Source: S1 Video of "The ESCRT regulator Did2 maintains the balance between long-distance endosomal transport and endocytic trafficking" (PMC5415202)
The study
The authors examine what Did2, a regulator of the ESCRT membrane-remodelling machinery, does in hyphae of the plant-pathogenic fungus Ustilago maydis. They delete genes and film fluorescently tagged proteins in living hyphae.

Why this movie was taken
It is part of the basic description of where Did2 is found in hyphae. It shows one hypha of strain AB33did2G, a laboratory strain switched from yeast to hyphal growth by changing the nitrogen source, about 6 h after induction. Did2 carries Gfp at its C-terminus and is expressed from its own promoter; no other gene is deleted. Single panel, one fluorescence channel, apparently shown with inverted grey levels, so darker means more Did2-Gfp. The frames do not label which end is the growing tip. Exposure 150 ms per frame; the printed clock is in seconds and runs from 0 to about 21.9 s. Playback is 5 frames/s, slower than real time. Scale bar 10 µm.

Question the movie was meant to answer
Where is the Did2-Gfp signal within the hypha, and how does it behave over time?

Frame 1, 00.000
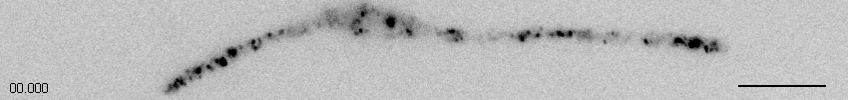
This Ustilago maydis hypha is a long, polarised cell that depends on microtubule transport. Other work shows that Rab5a-positive early endosomes shuttle through such hyphae, driven by kinesin-3 and dynein, and carry mRNAs and ribosomes as well as membrane cargo. Endosomes also mature: ESCRT complexes sort ubiquitinated receptors into inward-budding vesicles, and the resulting late endosomes fuse with vacuoles. Did2, the relative of yeast Did2/Vps46 and human CHMP1, binds ESCRT-III and helps recruit the ATPase Vps4, which disassembles the ESCRT-III polymer. Did2 probably exchanges between a soluble cytoplasmic pool and endosomal membranes. Because Did2-Gfp is expressed from its own promoter, the movie can test whether Did2 sits on stationary compartments, on shuttling endosomes, or on both.

At the start, Did2 is concentrated in many discrete puncta along the whole hypha, as expected for a protein recruited to endosomes. The puncta crowd toward both ends and in the wider middle region, possibly the original cell body. Weaker haze between them fits a cytosolic pool, though out-of-focus compartments could contribute. In the close-up, one compact spot lies beside a lobed one that is probably two or more adjoining compartments. One frame cannot show which puncta move or what membranes they are.

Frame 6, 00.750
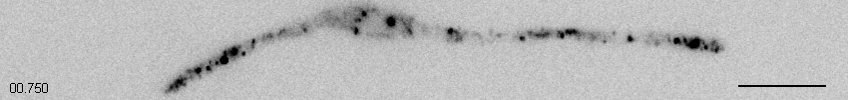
Did2 now shows two behaviours, suggesting that it occupies both stationary compartments and membranes being actively transported. The large, Did2-rich spots in the wide region and toward one end barely move, while smaller puncta change position within fractions of a second. In the close-up, one small punctum leaves a neighbouring cluster and covers roughly 1.4 µm toward the nearer hyphal end, close to 2 µm/s. In the outer part of the other, longer arm, two puncta run toward each other: one comes inward about 1.7 µm at 2.3 µm/s, and by 00.750 both lie in one dense spot. Such directed movement is too fast and persistent for free diffusion of an organelle, and its two directions fit the motor-driven early endosomes known from these hyphae, although no endosomal marker confirms it here.

The lobed spot resolves into separate compartments, supporting the earlier reading, and its smaller part shifts until it touches the stationary compact spot. This could be passing, docking or overlap; fusion is not shown. The larger immobile spots could be later endosomes, where ESCRT-III would be abundant, or clustered endosomes. In Aspergillus, ESCRT-III likewise labels bright static specks, read as late endosomes, and fainter motile ones (PMC2884189).

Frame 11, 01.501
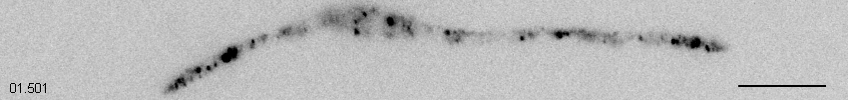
Did2-positive compartments keep converging and remodelling their clusters in the narrow arms, while others stay anchored. In the close-up, a Did2-rich cluster moves toward the wide region, touches a nearly stationary compact punctum within about 0.3 s and overlaps it. By 01.501, most signal lies on or just beyond that punctum, with a smaller lobe trailing. The displacement is roughly 1 µm at about 2 µm/s. Farther out in this arm, the two puncta that had run into one dense spot come apart on opposite sides: one lies about 1 µm farther inward by 01.201, the other about 1 µm farther outward by 01.501. The inward one keeps its speed, so the simplest reading is that they passed each other, as expected for endosomes carried both ways by kinesin-3 and dynein, although a bounce is not excluded.

In the other arm, a small punctum joins a cluster whose largest spot creeps about 0.4 µm toward the wide region. Conversely, the large spot and several small puncta in the wide region hold position. Size alone therefore does not predict mobility, qualifying the earlier contrast; motor engagement or tethering probably matters more.

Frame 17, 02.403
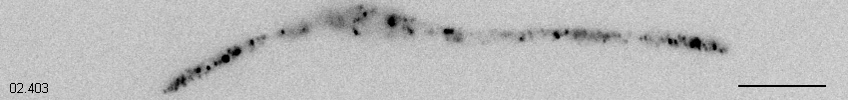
Did2-positive compartments that had been packed together now come apart, so contact between them is at least partly reversible. In the close-up, a round, Did2-rich compartment stays fixed while the lobed cluster beside it separates within about 0.5 s. The cluster's larger part shifts roughly 0.4 µm toward the wide region, and a small lobe stays between them and weakens. The round compartment keeps its outline, so this pair had been adjoining or overlapping in projection rather than fully fused. The average of about 0.5 µm/s is slower than the earlier runs, perhaps because tethering or opposing motors restrain the cargo. The cluster's shrinkage could reflect compartments leaving focus or Did2 release; the movie cannot distinguish these.

In the other arm, the resting puncta nearest the wide region gain a newcomer. A punctum from farther out runs almost 2 µm inward through this interval at about 2 µm/s, and by 02.403 it lies against the resting material as one elongated body, so the cluster here tightens by delivery rather than by general contraction. A cluster farther out briefly separates into two. The main spots of the wide region hold position, probably anchored or lacking active motors.

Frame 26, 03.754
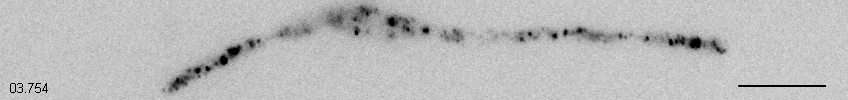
A Did2-positive compartment leaves its neighbour and is carried toward the wide region, continuing an inward run that began farther out. At 02.403 two Did2-rich compartments adjoin in the arm beside the wide region, one of them the punctum that has just run in. By 02.703 they have separated: one stays put and fades, while the other covers about 1.9 µm by 03.754 without a visible pause, averaging 1.8 µm/s. Direction and speed nearly match the incoming run. Either the newcomer carried on past the resting endosome, or it stopped there and the other left; overlap hides which. That steadiness strengthens the case for microtubule motors. Kinesin-3 or dynein could be responsible, because microtubule polarity is not shown here and other work finds antiparallel bundles in the middle of such hyphae (PMC5476193).

The travelling compartment stays compact and Did2-rich throughout, so Did2 remains associated with the membrane during transport, although individual molecules may still exchange. The neighbour's fading could reflect defocus or Did2 loss.

In the wide region, a small punctum moves along the cell edge for about 1 µm and then can no longer be followed. The largest spots there and near both ends stay almost stationary, so transport is selective, probably through tethering or motor engagement.

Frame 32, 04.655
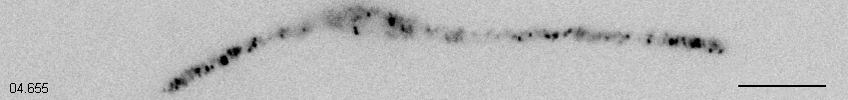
The Did2-positive cargo heading for the wide region divides into a moving and a stationary part, so one punctum can contain membranes with different motor engagement. Within 0.15 s of 03.754 the compact spot resolves into two. One part continues in the same direction, covering about 1.3 µm by 04.355 at roughly 2 µm/s, while the other stays almost in place. The earlier single traveller was therefore probably two adjoining endosomes by 03.754, or one overlapping a resting endosome. Fission is possible but not demonstrated.

The moving part reaches a resting punctum beside the large, immobile Did2-rich spot, touches it by about 04.505, then becomes diffuse. This fits docking or passing out of focus, and gives no evidence of fusion. The part left behind loses nearly half its signal within 0.9 s, far faster than the slow decline of the whole hypha, so general bleaching is unlikely. Defocus or Did2 release remains possible; the movie does not report Vps4 action.

In the outer part of the longer arm, another punctum creeps outward through the interval at about 1.2 µm/s. The main spots near both ends remain anchored.

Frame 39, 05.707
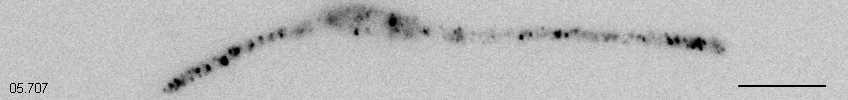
Did2-positive compartments separate and regroup side by side, consistent with cargo on shared tracks alternating between motor-driven runs and rest. In the arm containing the close-up, a Did2-rich punctum leaves its resting neighbour and travels about 2 µm toward the wide region at roughly 2.4 µm/s. It weakens on the way and by about 05.556 reaches the outer member of an already resting pair. That would fit release from a tether, or one motor winning over another.

The neighbour it left elongates around 05.106, then becomes larger, rounder and slightly displaced. Another Did2-positive endosome may have joined or overlapped it; local Did2 recruitment or refocusing would look similar. The two-lobed neighbour beyond it becomes one compact punctum that stays separate, so proximity alone does not lead to merging. At the wide region's edge, the faded punctum left behind by the earlier traveller regains most of its signal in place by 05.707, which points to refocusing or a new arrival rather than lasting loss of Did2.

In the opposite arm, a cluster opens into a row of spaced puncta, again showing reversible association. The largest Did2-rich spots, in the wide region and that arm, remain anchored.

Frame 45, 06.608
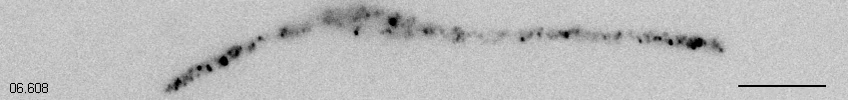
A Did2-positive membrane compartment probably leaves the wide region's edge and travels into the adjoining arm while other material stays behind. The compact punctum becomes two-lobed by 05.857. From 06.157 its outer part can be followed as a faint spot moving steadily outward, about 1.8 µm overall by 06.608 at roughly 2 µm/s. Its direction opposes the earlier runs toward the wide region, strengthening the evidence for two-way motor transport at this junction.

Both parts fade sharply around 06.157, but the inner one regains strength by 06.458 almost in place. Refocusing or another endosome's arrival explains this more simply than Did2 leaving and rebinding.

Beside the large anchored spot, a small punctum sharpens, creeps inward and fades without visibly merging. In the same arm, a long-resting Did2-rich pair regroups: the inner, larger member smears out around 06.007 and shifts outward about 1 µm at roughly 1.2 µm/s, and by 06.458 its signal is gathered on the outer member as one compact spot. Docking or overlap would look the same, so fusion is not shown. The main spots elsewhere remain strong and in place.

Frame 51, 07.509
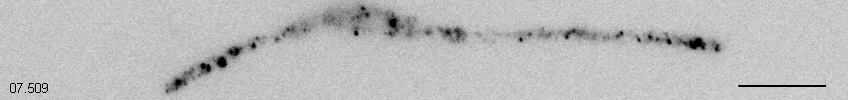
Did2-positive membranes now leave a shared cluster in the arm beside the wide region and travel outward, while one part stays behind, again suggesting selective motor engagement. The two-lobed punctum there opens by 06.908 into a compact resting part and a broader part. The broader part advances about 1.6 µm by 07.509, averaging 2 to 3 µm/s, and its signal becomes more compact, perhaps through endosomes bunching or refocusing.

Ahead of it, a sharp Did2-rich punctum stands out at 06.908. It lies on the path of the faint compartment that had just left the same place, so it is most simply that traveller coming back into sharp focus. It goes on outward at about 2 µm/s and reaches a diffuse cluster by 07.359, where it can no longer be followed. Two endosomes thus leave one site about a second apart and follow each other along the same route; docking or overlap at the end is possible, and fusion is not shown.

Near the end of the shorter arm, a large Did2-rich compartment creeps about 0.5 µm toward the wide region until it touches its neighbour, so even strong spots are not all fixed. The largest spots in the wide region and near both ends hold position.

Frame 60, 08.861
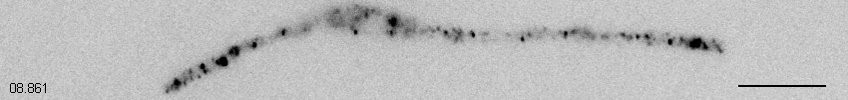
Did2-positive membranes briefly bunch in the arm beside the wide region, then come apart in opposite directions. The compact punctum inside the cluster seems to advance about 1 µm outward by 07.809, overlapping diffuse resting material. Together they form one dense body that continues outward until 08.110.

By 08.410 a smaller punctum has emerged on the outer side. It slows from roughly 2.5 to below 1 µm/s and lies about 1.3 µm beyond the dense body's 08.110 position by 08.861. An inner punctum meanwhile drifts about 0.6 µm back toward the wide region; whether it came from the dense body is uncertain. Opposed motor-driven endosomes meeting on shared tracks would fit this.

The diffuse material between them persists much as before, so passage or transient tethering is likelier than fusion. The dense signal comes and goes in about half a second, probably through overlap rather than new Did2 recruitment and release.

The large Did2-rich spots elsewhere remain anchored.

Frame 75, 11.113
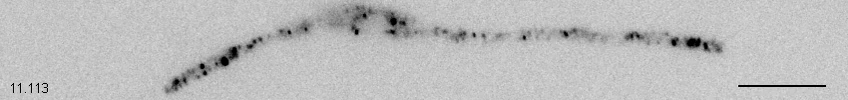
Did2-positive compartments again make directed runs of several micrometres while brighter ones stay at fixed sites. In the longer arm near the wide region, a punctum sets off inward at about 09.8 from beside the outward traveller noted earlier, crosses the diffuse cluster and covers roughly 3 µm by 11.113 at about 2.5 µm/s. That outward traveller has apparently stopped: a spot remains near its 08.861 position, though it dims in between.

In the wide region, a Did2-rich compartment at the cell edge stays put, while a weaker punctum parts from it at about 09.9 and runs along the edge for some 3 µm at 2.4 µm/s, reaching the material below the large anchored spot by 11.113. A still fainter one comes the other way along the same edge and meets it near 10.2. The simplest reading is a shared microtubule track, although none is labelled. Another punctum in this region, nearer the shorter arm, appears for under a second and vanishes, probably by crossing the focal plane. Next to the large spot, a smaller punctum becomes distinct by 10.813 and persists about 1 µm away, so that spot had adjoining membranes.

Farther out in the longer arm, scattered signal gathers into a cluster and leaves a Did2-poor gap.

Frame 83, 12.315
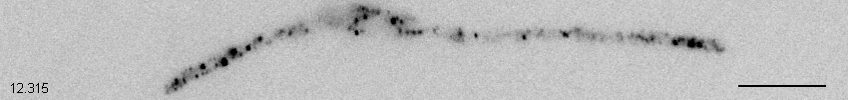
Did2-positive compartments are carried both ways past the large anchored spot, and two adjoining ones separate in opposite directions. At 11.264 the material below that spot, where a punctum had just run in along the cell edge, resolves into two. The inner one travels back along the edge through the wide region, about 3 µm by 12.315 at roughly 2.5 µm/s, and reaches the stationary punctum there. It stays weak and varies in strength, probably from slight defocus, and docking or fusion cannot be judged. If it is the recent arrival, it has reversed. The other moves outward, at first near 1.5 µm/s, covering about 2 µm. Meanwhile the punctum running inward along the longer arm keeps on for another 2.5 µm, so that by 12.315 the two approach head-on in a row of puncta at the junction. Opposing motors or separate microtubules would explain this.

The traveller skirts a Did2-poor pocket ringed by puncta, so cytoplasm and probably a track run along its edge. The pocket is probably a vacuole or the nucleus, an obstacle that endosomes go around.

In the longer arm, the recently gathered cluster loosens into weaker puncta, so that gathering was temporary. The main Did2-rich spots stay anchored.

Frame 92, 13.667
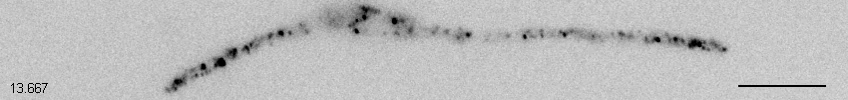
Did2-positive compartments meet, pass, start and reverse, as expected if motors and tethers compete. At the junction of the wide region and the longer arm, the inward and outward travellers coincide in one compact spot at 12.465 and are separate again 0.15 s later. One punctum then rests near the junction while another continues outward, about 2.5 µm by 13.367 at over 2 µm/s, so they most simply passed each other.

In the close-up, the compact punctum outside the large resting cluster gives way within 0.3 s to two, about 0.9 µm apart. Separation of adjoining endosomes fits, but a new arrival would look similar. The gap then narrows at roughly 0.6 µm/s, without visible merging. A weaker neighbour later shifts about 1 µm toward the wide region.

In the longer arm, the punctum that had halted after running outward now moves back about 0.8 µm, near 1 µm/s, and is beside a cluster by 13.667. It stayed visible through its rest, so a pause followed by reversal is likely. Near that arm's end, another punctum leaves the cluster toward the wide region at about 1.5 µm/s, while one at the extreme end becomes distinct and stays.

The large spot in the close-up's arm creeps about 0.3 µm outward, so "anchored" there means restrained rather than immobile. The main wide-region spots stay fixed.

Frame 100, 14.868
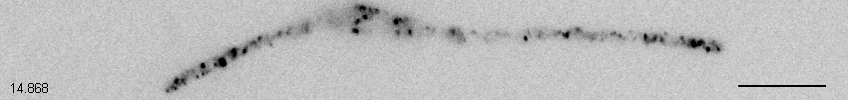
Did2-positive membranes regroup over short distances, and some of the clusters last much longer than others. In the close-up, near the end of the longer arm, two weak puncta beside a large Did2-rich cluster give way within 0.15 s to one compact punctum between them. It strengthens by 14.117, then holds position to 14.868. Two small endosomes probably drew together and were tethered. Refocusing or local Did2 recruitment could also explain the gain, and fusion is not shown. The neighbouring cluster, compact at 14.267, opens into two main lobes but stays in place, so it still contains separate compartments.

Near the wide region's junction with this arm, by contrast, the reversed punctum runs into the diffuse resting cluster, forms a dense spot with it around 14.267 and comes out on the inner side by 14.868, about 1.7 µm from its start at roughly 1.5 µm/s. The dense spot was therefore passage through resting endosomes, and the cluster left behind looks much as before. The punctum that left the end cluster continues inward, slower at about 1 µm/s.

The large spot in the other arm has stopped creeping, supporting restraint rather than active transport.

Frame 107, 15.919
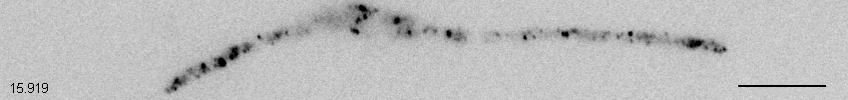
A Did2-positive endosome already travelling toward the wide region pulls clear of loose puncta in the outer part of the longer arm and speeds up, as expected if a tether gives way or one motor team gains the upper hand. It is most simply the one that left the end cluster earlier, since its track is continuous. In the close-up it advances below 1 µm/s at first, then reaches about 2 µm/s, covering roughly 1.7 µm by 15.919. It stays compact and strong, whereas the puncta it leaves disperse into haze, probably as they spread or leave focus. The traveller intensifies abruptly at the end, too fast for new Did2 recruitment to be the simplest explanation; refocusing or overlap fits better. It draws level with a weak resting punctum, but the two remain distinct.

In the shorter arm, a small punctum runs outward about 1 µm, near 2 µm/s, onto a Did2-rich cluster by 15.319 and is no longer separable, suggesting docking or overlap. At the wide region's junction with the longer arm, the punctum that has just crossed the resting cluster sharpens, stops on its inner side by about 15.3 and rests. The main spots remain restrained.

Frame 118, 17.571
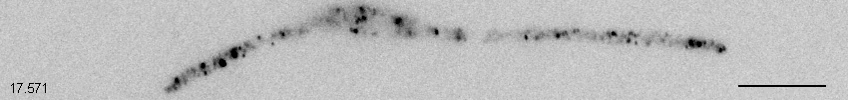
Three Did2-positive compartments travel in the same direction while their neighbours stay put and a fourth runs the opposite way, so motor-driven transport of individual endosomes fits better than cytoplasmic flow. In the close-up, the traveller in the longer arm keeps going toward the wide region for about 2 µm, slowing from nearly 2 to near 1 µm/s, then halts beside weaker puncta by 17.271. It stays compact and Did2-rich. Behind it, haze drifts the same way and resolves into several puncta, so some of that "cytosolic" signal was probably unresolved endosomes. Nearer the wide region, a much fainter punctum runs outward almost 3 µm by about 16.9 at nearly 3 µm/s, crossing a Did2-poor stretch. Weakly labelled endosomes thus make the fastest, longest runs here.

At the junction, the resting punctum moves on inward about 1.5 µm, stopping beside a neighbour.

In the wide region, a Did2-rich spot at the cell edge splits: one part stays, while the other travels almost 2 µm toward the shorter arm by 17.271, then becomes diffuse. Contrary to earlier notes, this main spot was not wholly anchored; it held separable membranes, although the movie cannot exclude fission.

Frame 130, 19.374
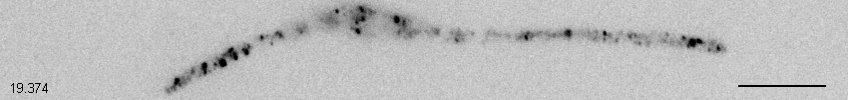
Oppositely moving Did2-positive membranes meet and part, with at least one probably passing or reversing. In the close-up, a punctum that had rested in the middle of the longer arm for most of the movie and recently begun to drift inward moves about 0.5 µm further toward the wide region by 18.172, while diffuse material approaches from the inner side and they overlap. By 18.473 two compartments are resolved. The stronger runs outward about 1.6 µm by 19.374, near 2 µm/s, ending broader, probably beside or overlapping other endosomes. The weaker moves inward almost 2 µm at about 2.4 µm/s and nears a resting punctum that barely moves throughout, which argues against cytoplasmic flow. Either the endosomes passed, or the strong traveller reversed through a switch in motor dominance; identity is uncertain during overlap.

In the shorter arm, a compact punctum separates from a Did2-rich cluster and moves about 1 µm toward the wide region, leaving the rest in place. Farther out in the longer arm, the earlier inward traveller, halted for over a second, sets off again in the same direction after 18.473 and speeds up, so its stop was a pause, consistent with release from a tether. The largest wide-region spot remains restrained.

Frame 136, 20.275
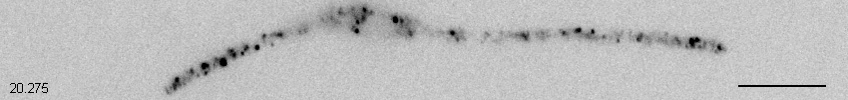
Did2-positive endosomes again run in both directions, some carrying on after contact while others converge. In the close-up, the broad spot where the outward run had ended breaks up within 0.3 s. One punctum creeps outward at below 1 µm/s and a weaker part stays on the inner side, so the spot was an overlap or brief association, not evidence of fusion. From 19.674 a faint punctum approaches from farther out at roughly 2 µm/s, strengthening as it tightens. By 20.275 it and the outward creeper adjoin as one elongated, Did2-rich body, probably docked or overlapping. The inward traveller that had paused and resumed keeps advancing, about 1.3 µm at a steady 1.5 µm/s.

In the shorter arm, the compact punctum recently freed from its cluster travels a similar distance toward the wide region, leaving weaker signal behind. At the wide region's junction with the longer arm, a punctum runs outward almost 2 µm and tightens beside the resting cluster. It starts where the inward-moving punctum had stopped, so it is probably the same endosome reversing once more after a rest, during which it dimmed. Repeated pauses and reversals fit one cargo that can engage both motors. The large wide-region spots and end clusters remain restrained.

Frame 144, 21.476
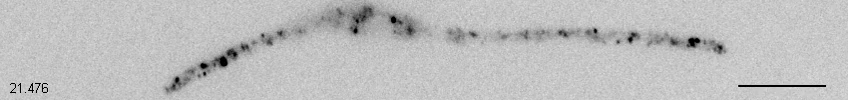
Did2-positive endosomes go on meeting and separating, so their contacts remain brief. In the close-up, the elongated body in the longer arm comes apart. Its outer part moves outward about 1 µm, at just under 1 µm/s, until it lies beside a Did2-rich punctum that itself creeps outward only about 0.3 µm. The mover grows weak and diffuse by 21.476, probably through defocus, although Did2 release is possible. A compact punctum at the cell edge nearby stays in place, while one farther out shifts inward by almost 1 µm. Neighbours thus differ in direction and mobility, again favouring selective motor engagement over flow.

At the wide region's junction with this arm, the compact spot crosses the resting cluster and probably emerges on its outer side, covering about 2.4 µm at roughly 2 µm/s overall. Overlap with that cluster was therefore passage or a short pause, not lasting capture. In the shorter arm, the inward traveller weakens and can no longer be followed securely.

The largest Did2-rich spots remain restrained and strong.

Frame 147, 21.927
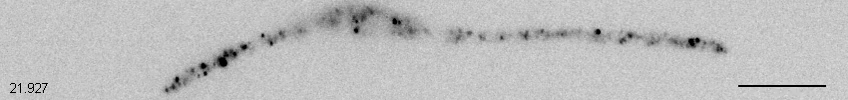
Did2-positive compartments now mostly hold position. In the close-up of the wide region, two Did2-rich compartments, one at the cell edge and one about 1 µm inside it, stay fixed while weaker material around them changes shape within about half a micrometre. A shoulder on the edge compartment disappears, but defocus or overlap would explain this as well as fusion.

In the longer arm, the punctum at the cell edge that had been resting creeps outward about 0.4 µm, near 1 µm/s, and the cluster beyond it loosens, again suggesting weak restraint. The punctum near the junction cannot be followed securely.

Over the whole movie, Did2 marks both restrained compartments and membranes making directed, two-way runs, consistent with Did2 on microtubule-transported endosomes. The hypha's total signal falls by about a quarter, probably through bleaching, and the strongest spots are too bright in this display to show how much they dim; moving puncta can still be followed to the end, so the pattern of movement is not lost. The movie does not establish endosomal identity, maturation stage or Did2 exchange; those would need markers and photobleaching.

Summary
Did2 helps recruit the ATPase Vps4 to ESCRT-III, so it is expected on endosomes that are sorting cargo inward. In this hypha, Did2-Gfp marked many puncta along both arms and the wide middle region throughout (00.000 to 21.927), over a weaker haze.

Two behaviours coexisted. Large Did2-rich spots in the wide region and near both ends stayed largely restrained, although the largest wide-region spot crept about 0.7 µm (by about 17 s) and another released a moving part (by 17.271). Smaller, often weaker puncta made directed runs at about 1 to 3 µm/s, commonly 1 to 3 µm but some of 5 to 7 µm: toward the wide region (01.05–03.754, 09.8–12.465, 12.4–17.271) and away from it (05.7–09.3, 14.7–16.9), while neighbours rested. Known kinesin-3 and dynein transport of early endosomes explains this better than cytoplasmic flow.

Compartments repeatedly met, paused and separated (00.750, 04.655, 12.465, 14.267, 18.172–20.275), so most contacts were probably passage or brief tethering. One punctum probably ran outward, rested about 3 s, returned, rested and ran out again (05.7–21.476). Fusion was never demonstrated. The overall pattern changed little over 22 s apart from slow dimming, suggesting ongoing traffic rather than a response.

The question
The movie answers this clearly for position and motion, and only partly for identity. Did2-Gfp is concentrated in puncta throughout the hypha, with a weaker diffuse signal (00.000). Some puncta remain restrained, whereas others run in both directions, pause and probably reverse. The clearest runs are at 02.703–03.754, 09.8–12.465 and 12.4–17.271 toward the wide region, and at 05.7–08.110, 14.7–16.9 and 19.5–21.476 outward. Opposite runs meet in one place at 00.750, 12.465 and 18.173–19.374.

The travelling puncta are probably early endosomes: a companion film of Rab5a-Gfp in this study shows mostly long, crossing, two-way runs and few static signals. The restrained Did2 spots have no such counterpart there and may be later endosomes. In Aspergillus, ESCRT-III marks bright static specks and faint motile ones, and some DidB (Did2) sits on Rab5 endosomes (PMC2884189). No marker tests this here. The haze may include unresolved endosomes as well as cytosolic Did2, and the growing tip is not identified.

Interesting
1. Large Did2-rich spots persist in nearly the same places for 22 s. They could be maturing endosomes near vacuoles, or tethered clusters. I am confident of their persistence, but not of their identity. Co-imaging Did2-Gfp with Rab5a, Rab7 and a vacuole dye would test this.

2. Adjoining compartments separate, one leaving while the other stays (03.904, 11.264, 17.271). This could reflect selective motor engagement, release from a tether, fission, or passage of one endosome over another, as at 00.750 and 14.267. Separation is clear and its mechanism uncertain. Two-colour imaging of endosomes and motors at higher resolution, with conditional dynein or kinesin-3 mutants, would help.

3. Travelling compartments skirt a Did2-poor pocket in the wide region, in both directions along the same cell edge (about 09.9–11.113 and 11.264–12.315). It may be a vacuole or the nucleus, with a track routed around it. My confidence in the shared route is moderate, and in the pocket's identity low. Labelled microtubules with nuclear and vacuolar markers would show it.

